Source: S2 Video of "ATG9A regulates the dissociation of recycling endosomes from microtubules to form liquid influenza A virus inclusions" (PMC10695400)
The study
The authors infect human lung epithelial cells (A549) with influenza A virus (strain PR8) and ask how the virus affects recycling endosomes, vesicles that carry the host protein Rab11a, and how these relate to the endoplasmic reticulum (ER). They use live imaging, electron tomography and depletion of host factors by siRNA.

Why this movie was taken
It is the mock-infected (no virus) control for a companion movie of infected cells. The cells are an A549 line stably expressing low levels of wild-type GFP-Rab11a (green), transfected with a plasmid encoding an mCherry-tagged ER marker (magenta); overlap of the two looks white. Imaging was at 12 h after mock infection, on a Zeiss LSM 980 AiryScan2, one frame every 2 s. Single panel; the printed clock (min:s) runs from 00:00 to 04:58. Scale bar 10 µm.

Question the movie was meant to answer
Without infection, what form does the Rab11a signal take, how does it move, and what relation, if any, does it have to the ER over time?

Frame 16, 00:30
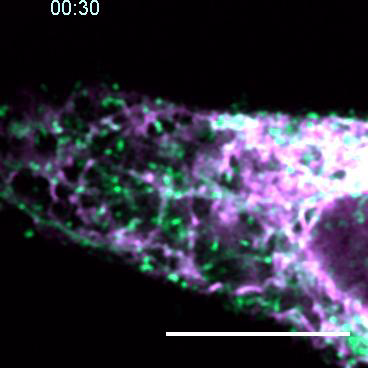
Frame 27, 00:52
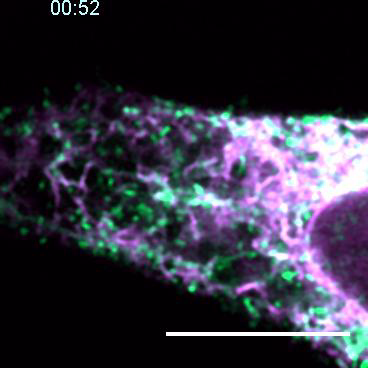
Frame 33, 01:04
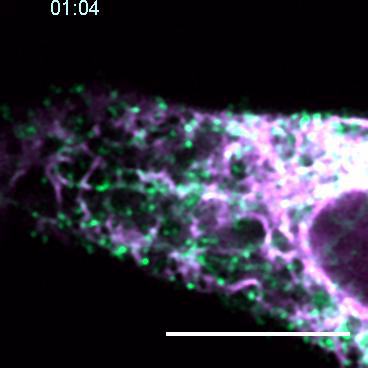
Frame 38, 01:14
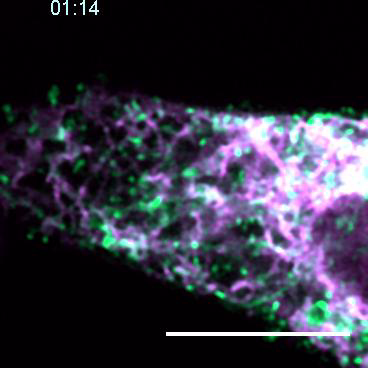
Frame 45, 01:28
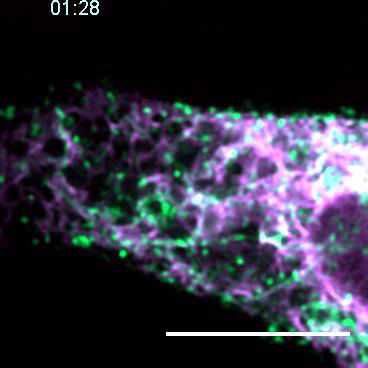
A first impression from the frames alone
Rab11a strands seem to bead and become smooth again, which could be reversible pearling rather than fission. Seen: a smooth strand with one punctum on it (00:16) becomes a row of fairly evenly spaced beads along a similar line (00:24). Later the strand is continuous with rods (02:50), beaded (02:56, from the notes) and smooth again about 2 s later (02:58). Known: membrane tubules under tension or with changed coat density can pearl without being cut. Inference: return to a smooth strand within one frame interval is hard to explain by fission and complete re-tubulation. It fits a continuous membrane that swells and relaxes, or Rab11a and effectors clustering on an intact tubule. The main rival is carriers running on a microtubule or on a neighbouring tubule. Focus drift could also swap one strand for another.

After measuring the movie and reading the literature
Bright spots on a Rab11a strand, pearling unproven
In one uninfected cell, bright spots of a recycling protein sit on and beside thin strands carrying the same protein, and neither of the two episodes proposed shows a strand turning into beads and back.

The tests that would settle this cannot be run on this movie: faster imaging, bleaching of one bead, and a second membrane marker. What follows concerns two episodes in one cell.

The first reader proposed that a Rab11a strand between nucleus and margin breaks into even beads and becomes smooth again. Strands and puncta are real. In neither episode is one strand shown to turn into beads and back.

In the early episode the stills left out f10-12. A thin strand carries one punctum in f8-10 and three in f11. In f12 only separate blobs are seen, and the best path is weaker. The f13 row lies up to 0.6 um from the f11 axis and scatters within two frames. Its spacing is no more regular than chance (p=0.39). Strands shift sideways even between f10 and f11, so an axis fixed in one frame cannot prove that a strand has gone.

In the late episode four puncta sit along the strand in f89, with marginal regularity (p=0.046, three gaps). Strand signal shows at most points between them, at levels like those of f90. One stretch, at x=180-192, does have lower contrast than in f88, which favours the pearling idea, although its raw intensity changed little and a neighbouring blob disturbs the measure. In f90 a bright punctum lies about 0.6 um off the smooth strand, 3 px from an f89 punctum. The summed strand signal falls 39% as the row goes. That suits carriers leaving, but dissolving clusters would do the same, and the sum varies between other frames. Puncta cannot be linked securely at 2 s.

I therefore favour separate Rab11a puncta or carriers on and beside shifting strands, at about 78%. That they are separate carriers, and that they share a microtubule, is inferred. In two mock spinning-disc movies, puncta do lie on brighter microtubule signal, with bleed-through not excluded. Focus changes after f91 and codec blocks limit any reading of fine gaps.

The source paper prints this strand with puncta in Fig 1D and calls the mock pattern a tubulovesicular network that mostly does not fuse or divide. I found no mention of beading. Fig 6 and S1 Fig were not opened. The nearest recycling-tubule papers I opened describe vesiculation and scission, and pearling is described in axons. What remains possibly new is one frame pair, f89-f90, as reversible swelling or clustering, at about 10%. The ordinary part is already in the source paper.

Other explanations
1. Reversible pearling of an intact tubule, about 5%. For: f89 spacing (p=0.046), lower contrast in one f89 gap, smooth strand in f90. Against: other gaps unchanged, line sum not conserved, punctum off axis in f90; the early episode changes route. Tube width is unresolved, so it is not excluded.
2. Rab11a or effector clusters on an intact tubule, about 7%. For: puncta on a continuous strand in f8-11 and f91; clusters that dissolve would also lower the line sum. Against: off-axis punctum in f90; free puncta of similar look nearby.
3. Fission and new tubulation, about 5%, mainly f11-13. No cut is resolved.
4. Focus change or codec blocks alone, about 5%: they add to apparent gaps and to the loss of the strand after f91, but do not make the strand or puncta.

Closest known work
Nearest: PMC10695400 (source, opened), same strand with puncta in Fig 1D; what is left is only the unproven f89-f90 bead-to-smooth change. PMC4214196 (opened, passages): GRAF1 and EHD1 vesiculate recycling tubules; notes the bead-like CD59 pattern is typically obtained after fixation; about fission, not recovery. PMC8353527 (opened, passages): Rab11 tubules rare in controls, dense after LITAF/CDIP1 loss; scission. PMC9081326 (opened, passages): KIF13A extends recycling tubules, which then undergo fission. PMC11706780 (opened, passages): axon pearling set by membrane mechanics; different membrane; cites reversible pearling in live cells (Heinrich 2014, not opened). PMC8203412 (opened, passages): Rab10 tubules lacking Rab11. Abstracts only: PMC3120830, PMC5599730, PMC13627768.

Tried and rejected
Ridge detector for S13/S14: missed visible strands in the main movie. Path tracer as a presence test: also scores high in f18, f80 and f92. Fixed f11 axis as proof of loss in f12: reads near zero in f8-10 too. Nearest-neighbour linking: only modestly above chance. Line sum as a conservation test: weak, varies between frames. ER tubule identity: not supported for f10 and f90, slight excess in f83 and f91. Whole-field drift: <=1 px per step; the first drift test was pinned by the static overlay. My first report gave the f89 gap contrasts as 22-47; the correct values between puncta are 27, 1, 42, 44, 41, 41.

